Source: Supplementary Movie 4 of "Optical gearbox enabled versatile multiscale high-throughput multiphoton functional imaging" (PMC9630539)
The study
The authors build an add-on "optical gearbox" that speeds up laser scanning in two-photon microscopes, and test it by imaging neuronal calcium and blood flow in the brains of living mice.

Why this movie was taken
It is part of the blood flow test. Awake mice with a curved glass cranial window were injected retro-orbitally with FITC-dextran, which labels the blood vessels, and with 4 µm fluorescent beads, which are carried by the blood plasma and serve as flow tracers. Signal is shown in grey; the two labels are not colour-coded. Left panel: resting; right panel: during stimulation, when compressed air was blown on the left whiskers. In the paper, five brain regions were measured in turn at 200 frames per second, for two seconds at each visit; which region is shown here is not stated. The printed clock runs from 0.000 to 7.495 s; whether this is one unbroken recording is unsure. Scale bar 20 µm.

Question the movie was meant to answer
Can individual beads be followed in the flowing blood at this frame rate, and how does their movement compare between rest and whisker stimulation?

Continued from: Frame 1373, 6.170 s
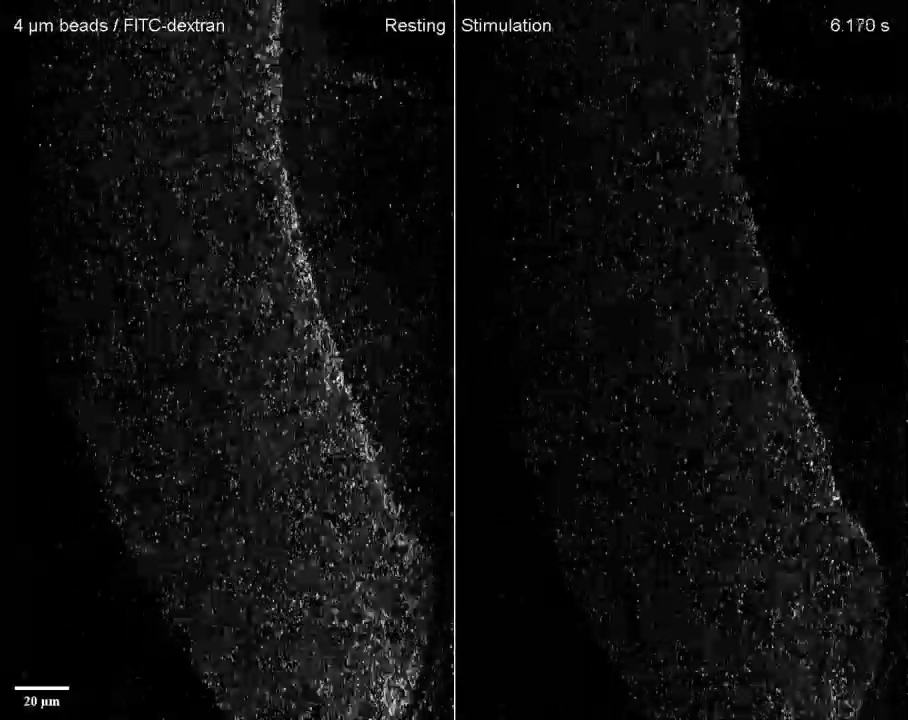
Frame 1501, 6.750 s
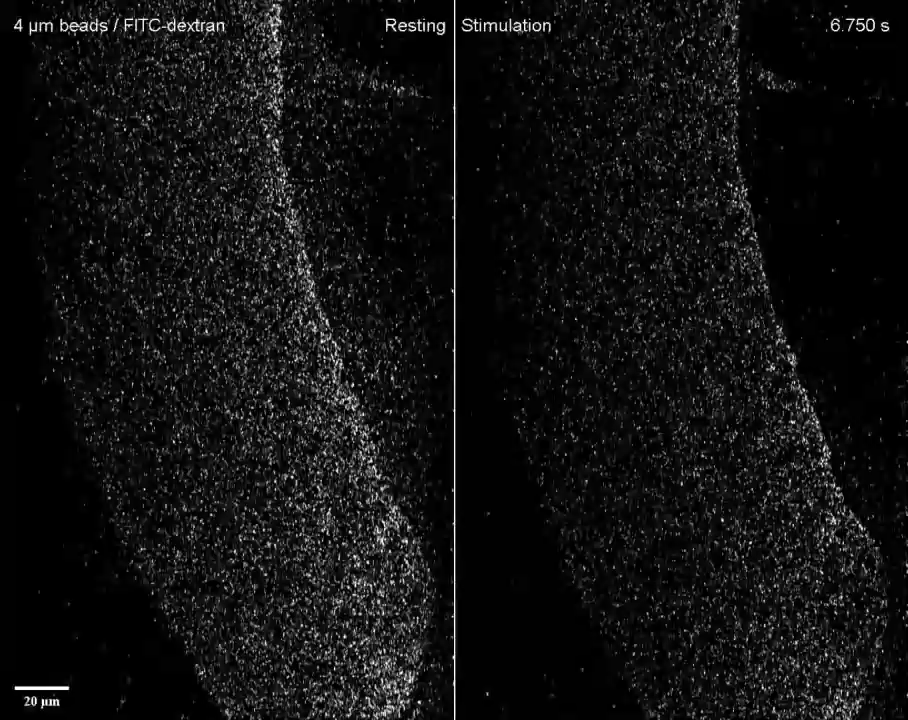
Plasma flow at rest carries a bead along most of the segment. It is faint at 6.455 s, about 22 µm inside the wall opposite the dextran-bright edge, brightens steadily, and leaves at the end away from the thin neighbouring vessel at 6.565 s. It averages about 2.3 mm/s. Like the dim resting bead at 3.000–3.040 s and the slow stimulation bead at 5.820–5.875 s, it is probably out of focus near the vessel's roof or floor for much of its run, where flow is slower, and comes into focus late.

The three faint-to-bright tracks, two at rest and one during stimulation, have similar speeds of 2.3–2.9 mm/s, unlike the larger difference seen between in-focus near-wall beads. This weakens the case that flow is uniformly faster during stimulation, although the depth of each bead is unknown.

A second, bright resting bead is caught once at 6.295 s, about 29 µm inside the same wall. During stimulation only one faint tracer appears, near mid-lumen at 6.630 s. Calibre stays steady at rest, and the outline during stimulation keeps its wider position.

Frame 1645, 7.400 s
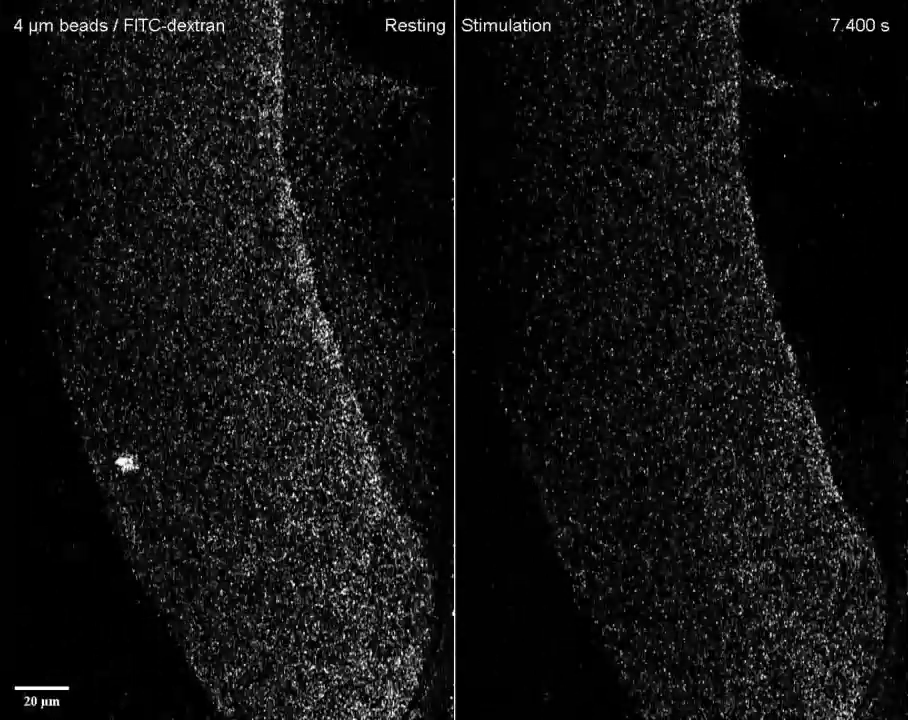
Blood at rest shows its fast core and its slower periphery in close succession. A bead about 27 µm inside the dextran-bright wall moves about 8 mm/s at 6.885–6.900 s, and one about 36–41 µm inside the opposite wall moves nearly 10 mm/s at 7.225–7.240 s. Fast core flow is therefore not peculiar to stimulation, where core beads ran at about 7–11 mm/s or somewhat more.

From 7.360 s another resting bead enters near the wall opposite the dextran-bright edge and follows it, 7–11 µm inside the endothelium, at about 3.1 to 3.5 mm/s through 7.400 s. This lies between the two earlier resting speeds measured near a wall, 2–2.7 and 4.4 mm/s. A layer about 10 µm from the wall moving at about a third of core speed is what laminar flow in so wide a vessel predicts.

During stimulation one bright bead is caught at 7.020 s near the axis. Calibre is steady at rest; during stimulation the outline stays wider on one side, without further change.

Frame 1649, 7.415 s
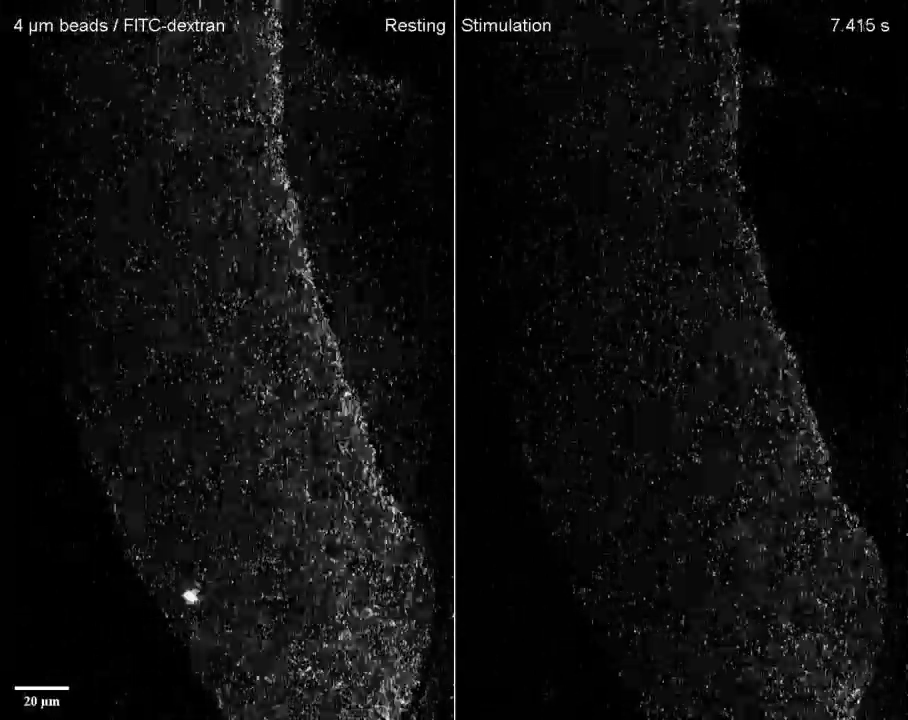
Flow at rest keeps carrying the near-wall bead along the endothelium: it moves about 55 µm in 15 ms, away from the end where the thin neighbouring vessel lies. It is almost certainly the same bead, because it keeps its brightness, stays about 10–12 µm inside the wall and moves parallel to it, as expected in laminar flow. Its speed is about 3.7 mm/s, or 18 µm per frame, slightly above the 3.1–3.5 mm/s of its earlier steps as it edges inward from the wall.

A parabolic profile would put the core near 9 mm/s, in line with the 7–10 mm/s of resting beads nearer the axis. In other work red cells blunt the profile, but less so in wide vessels [PMC9191662], so near-parabolic flow is plausible here. The speed still falls short of the 6–8 mm/s of near-wall beads during stimulation. No bead is visible during stimulation at this moment, and neither outline changes.

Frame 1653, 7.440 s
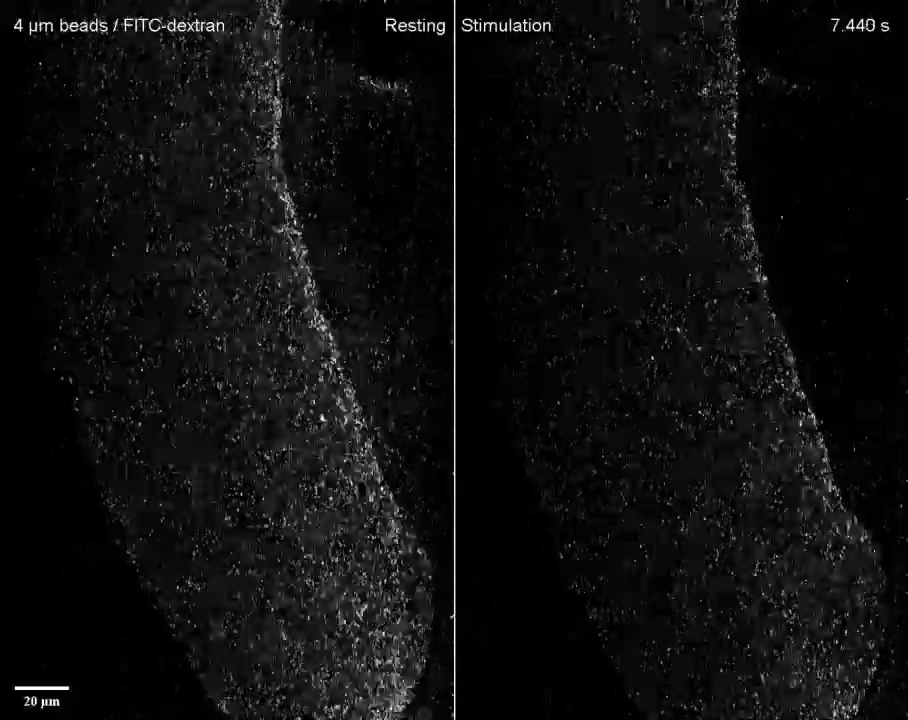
Flow at rest keeps its pace and carries the near-wall bead out of the visible segment. From 7.415 to 7.425 s the bead moves about 35 µm farther from the end with the thin neighbouring vessel, giving about 3.5 mm/s, which matches the previous step within measurement error. It stays roughly 10–13 µm inside the endothelium and follows the wall's slope, so this layer is laminar. Only about 20 µm then remained, or 6 ms of travel, so its absence at 7.440 s means it was washed out, not stuck.

Such a speed so close to the wall implies an average shear of about 300 per second across that layer. The endothelium normally senses shear of this kind. The whole track, from 7.360 s, covers about two thirds of a mouse heartbeat and varies only between 3.1 and 3.7 mm/s. With the smooth resting track at 0.515–0.625 s, this gives no sign of strong arterial pulsation, though neither is long enough to rule it out.

The bead looks round and about 6 µm across, as a blurred, saturated single sphere would. During stimulation no bead is recognisable, and neither outline changes.

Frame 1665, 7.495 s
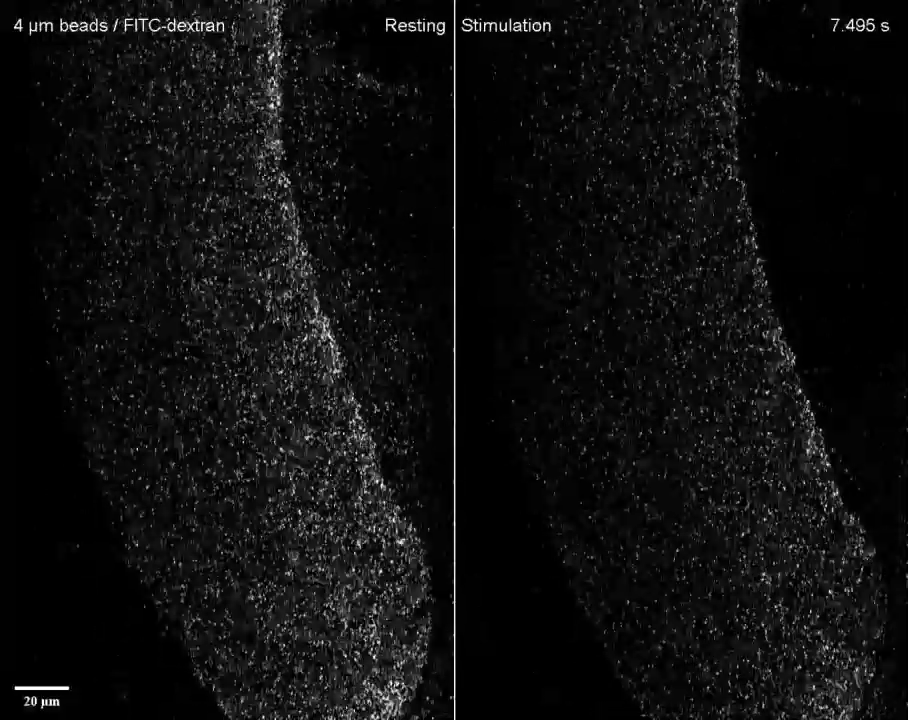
Blood flow continues, but no bead enters the imaged plane in either condition before the recording ends. At 2–4 mm/s near the wall a bead needs about 70–130 ms to cross, and in a 10 mm/s core about 30 ms, so a bright bead would probably have been caught. Tracers are therefore sparse, and the lumen is empty of beads most of the time even though many have passed.

The resting calibre is steady to the end. During stimulation the outline ends about 5–6 µm wider than it began, almost all of it at the wall opposite the dextran-bright edge, and the thin neighbouring vessel's in-focus stretch has slid about 13 µm toward the large vessel. Drift in focal depth is the simpler reading, but a small dilation cannot be excluded.

Beads have been followed in both conditions, always in the same direction. Near the walls, in-focus beads moved about 2–4.5 mm/s at rest and 6–8 mm/s during stimulation, while core speeds overlapped. Faster flow during stimulation is therefore suggested, but not separated from the difference in imaging depth. The vessel is probably a vein.

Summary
A large surface vessel, about 95–100 µm across, carries blood through an awake mouse's brain. FITC-dextran marks the plasma, and sparse beads report how fast individual layers move. Every tracked bead, in both conditions, moves away from the end where the thin neighbouring vessel lies, and none sticks to endothelium.

Sampled about every 14 ms, some 13 beads pass at rest and about 30 during stimulation. At rest, beads are followed at 0.515–0.625, 0.705–0.730, 3.000–3.040, 3.430–3.470, 6.455–6.565, 6.885–6.900, 7.225–7.240 and 7.360–7.425 s. During stimulation, examples are 0.340–0.365, 0.770–0.810, 0.840–0.865, 1.350–1.380, 4.930–4.960, 5.440–5.485 and 5.820–5.875 s. Speeds run from about 2 mm/s near a wall to about 10 mm/s in the core, as laminar flow predicts.

The resting calibre is steady. During stimulation the outline widens by about 5–6 µm at one wall between about 4 and 6 s. The thin neighbouring vessel's in-focus stretch slides at the same time, so drifting focal depth is likelier than dilation. Rapid brightness changes shared by both panels are probably compression; whether the clock is one continuous recording is unknown.

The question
Individual beads can be followed in both conditions: one resting bead near the wall is seen in nine successive samples (0.515–0.625 s), and even beads at 8 mm/s are caught two or three times (1.350–1.380 s).

The comparison suggests faster flow during stimulation, mainly near the walls. In-focus beads 5–15 µm inside a wall move about 2.0–2.7, 3.1–3.7 and 4.2–4.7 mm/s at rest (0.515, 7.360 and 3.430 s) against about 6, 7 and 8 mm/s during stimulation (0.840, 5.455 and 5.440 s). Core speeds overlap: about 7–10 mm/s at rest and 7–11 mm/s, sometimes more, during stimulation. Scan timing could lower the fastest values by up to about a fifth, in both conditions alike.

This does not show that the whiskers caused it. The two recordings cut the vessel at different depths, each bead's depth is unknown, beads are few, and stimulus onset, arousal and movement are not recorded here.

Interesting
Three beads, two at rest and one during stimulation (3.000, 6.455 and 5.820 s), start faint, brighten, and move only 2.3–2.9 mm/s although they lie well inside the side walls. They probably travel near the vessel's roof or floor and come into focus late. Confidence is moderate; imaging a depth stack, or tracking in several planes, would test it and allow a fair comparison of matched layers.

The vessel is probably a vein. It is wide, and near-wall tracks lasting up to about one heartbeat show no surge, whereas in awake mice arterioles stay pulsatile and venules little so [PMC9191662]. Core speeds near 10 mm/s leave some doubt. Labelling smooth muscle, tracing branches and recording an electrocardiogram would settle it.

More than twice as many beads pass during stimulation. Faster flow would deliver more, but so would a higher bead dose or a better-centred section. Stiff particles gather near walls in other work [PMC5712576]; here 6 of 13 resting beads and 5 of 30 stimulation beads lie within about 20 µm of a wall, so this movie does not show it clearly. Counting beads by depth with known concentration would help.

